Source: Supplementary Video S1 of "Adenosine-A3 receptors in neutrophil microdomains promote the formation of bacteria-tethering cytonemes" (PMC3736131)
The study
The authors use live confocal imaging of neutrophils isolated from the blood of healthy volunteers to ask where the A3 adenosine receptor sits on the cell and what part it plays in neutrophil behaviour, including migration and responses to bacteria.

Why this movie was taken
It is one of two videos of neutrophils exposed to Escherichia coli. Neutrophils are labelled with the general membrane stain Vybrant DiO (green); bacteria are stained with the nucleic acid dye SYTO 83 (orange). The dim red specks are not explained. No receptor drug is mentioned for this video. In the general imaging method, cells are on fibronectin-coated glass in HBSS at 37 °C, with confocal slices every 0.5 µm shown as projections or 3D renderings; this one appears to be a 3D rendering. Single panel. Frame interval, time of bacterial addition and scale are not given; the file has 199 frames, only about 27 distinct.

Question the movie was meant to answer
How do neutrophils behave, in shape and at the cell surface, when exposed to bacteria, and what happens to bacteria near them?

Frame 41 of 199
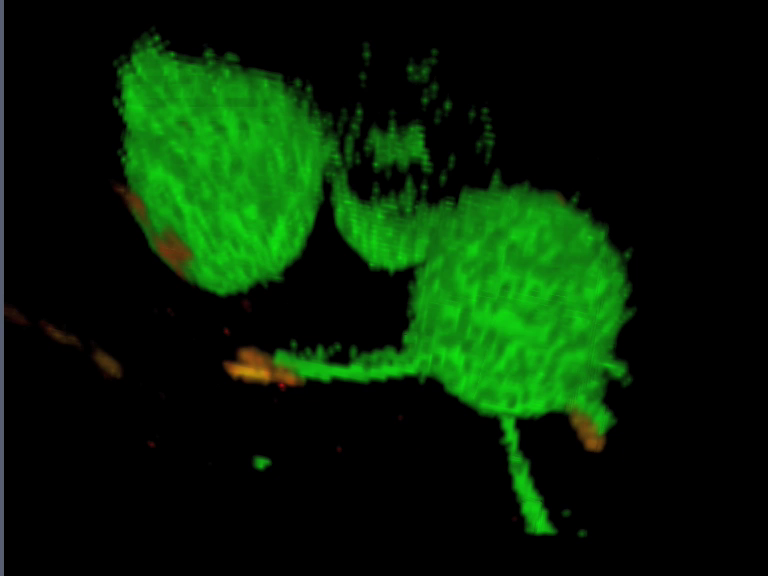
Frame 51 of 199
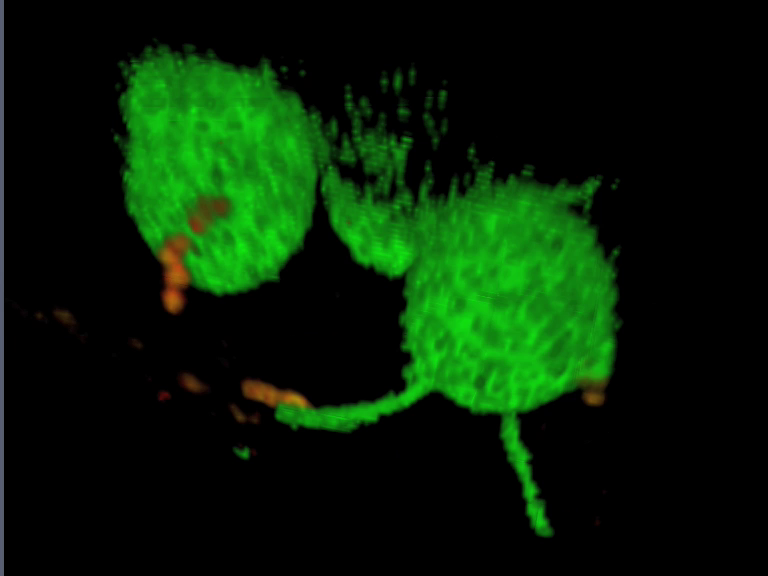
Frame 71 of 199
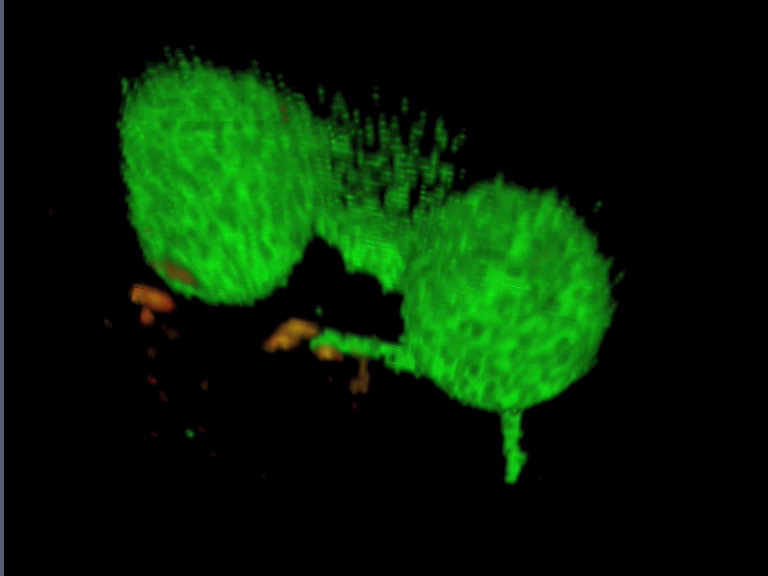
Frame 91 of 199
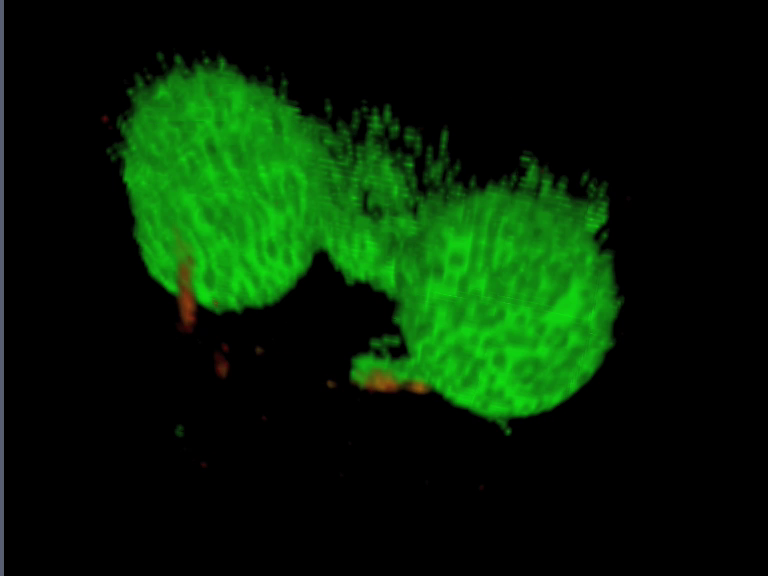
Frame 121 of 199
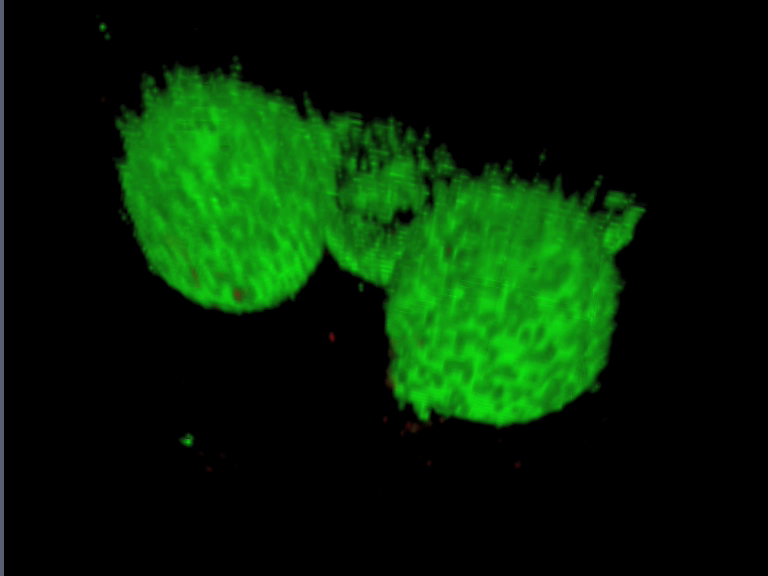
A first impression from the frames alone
A loaded membrane process shortens and brings bacteria to the cell body instead of being shed with them. Seen: a SYTO 83-positive clump sits at the tip at frame 41. It stays there as the process bends (51), straightens (61) and shortens (71). By 83-91 bacteria lie on a short stub, and at 105 a clump is held against the body by a short neck. Known from other work, as cited in the notes: neutrophil cytonemes are described as being shed with bound bacteria. Inference: this process works as a retractable catch line. The held clump could be replaced between sparse views, so its identity is probable rather than certain.

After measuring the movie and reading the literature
Neutrophil reels in bacteria on a membrane thread
One human neutrophil catches a clump of E. coli on the tip of a long membrane process, and the process shortens until a clump lies against the cell body, which is what the authors made this movie to show.

The tests that would settle this cannot be run from a rendered movie: depth in the raw stacks, tracking at the original interval, a label that tells outside bacteria from ingested ones, and scoring of many cells. What follows concerns one cell and one event.

Neutrophils put out thin membrane processes, called cytonemes or tethers. The first reader reported that one takes on bacteria, shortens, and brings them to the cell body. The pixels agree. Bacteria touch the outer process in none of four views before capture and in six of six views from frame 45 to 95. The tip goes from 146 to 53 pixels beyond the body between frames 55 and 95, and to 15 at frame 105; the nearest large clump moves from 139 to 29 to 19. Body size barely changes. By eye the bacteria pass from the tip, to the sides of a stub, to the body surface.

Some measurements limit the claim. The clump's area varies several-fold, so some bacteria may have been exchanged between views. After frame 105 the orange signal fades; uptake, loss, hiding and bleaching cannot be told apart, so phagocytosis is not shown. Cargo delivery did not repeat. In Video S2 two processes on two cells shorten, and neither carries visible bacteria back. In S3 the bacteria are stuck to the glass and the processes tighten without withdrawing.

A second process on the same cell, with no visible bacteria at its tip, shortens in the same views. With the two S2 processes, three of the four shortening processes I examined carried no visible cargo. Shortening therefore does not need visible cargo on that process, and this movie cannot show that capture causes it. Nor is there a standing link between the two: before capture their lengths disagree, after it they are not clearly related, and only 11 of 19 steps go the same way. The match during withdrawal is one episode, chosen after seeing the data.

The finding is the paper's own. The legend of this video says a tether is used to 'capture and retract' E. coli, the text says so, and Fig. 4A shows it with time stamps. The authors also suggest a common motor for all of a cell's cytonemes, from S3. The nearest other paper opened is a review saying that cytonemes are shed with bound bacteria, illustrated by fixed-cell electron micrographs. In this one event I saw no shedding while the process shortened. Nothing new is left in the reported finding; the shortening of processes without visible cargo is a small lead.

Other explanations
1. Tilting in depth. For: one rendered view. Against: process ends as a stub and a neck, with a clump at the body. About 0.07. 2. Exchange of bacteria between views. For: area 1572 to 169 to 534 px, extra clumps at 75. Against: contact in 6 of 6 views, 0 of 4 before. Partial exchange about 0.25; full replacement about 0.05. 3. Shedding of the loaded process. Against: no free loaded fragment seen while it shortens; sparse views could miss one. About 0.03. 4. Withdrawal unrelated to cargo, bacteria passive. For: the lower process without visible bacteria shortens in step (Spearman 0.94 over 9 views, 45-125) and 2 of 2 S2 processes shorten without visible cargo. Against a standing cell-wide link: the two S1 processes do not match before capture (left 101, 105, 74, 77; lower 0, 0, 49, 110), nor clearly afterwards (Spearman 0.54, p 0.22, 7 views), and only 11 of 19 steps share a direction. Compatible with delivery; about 0.5. 5. Orange loss after 105 may be uptake, detachment, hiding under opaque green or bleaching; cannot tell.

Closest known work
PMC3736131 (passages opened): same movie and same claim, so nothing is new in the reported finding; left over is only the shortening of processes without visible cargo. PMC7014225 (passages opened): review saying cytoneme binding leads to shedding with bound bacteria rather than phagocytosis; the opposite outcome, illustrated with fixed-cell electron micrographs, some after drugs or NO donor. PMC3791455 (abstract opening only): macrophage filopodia hold E. coli, a different cell and mechanism. PMC6469977 (abstract opening only): mast cell cytonemes trap Coxiella without uptake. Vonna 2006 and Romero 2011, 2012: known only through the review file.

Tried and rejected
Splices and zoom: 20 held views, stable body radius. Cargo delivery in S2: looked for in two cells and not seen. My first report left S2 cargo open; the close-ups count against a repeat. Standing cell-wide coordination: came out against (11 of 19 steps). Window 45-125 was chosen after seeing the data, so its 0.94 is descriptive. Orange total as uptake: rejected, S2 orange falls from 28,202 to 2,737 px across the frame. The body mask fails at the neck at 105 and for the large body after 135; the S2 reach of 40 at view 5 is a break in the mask, the process is long there.

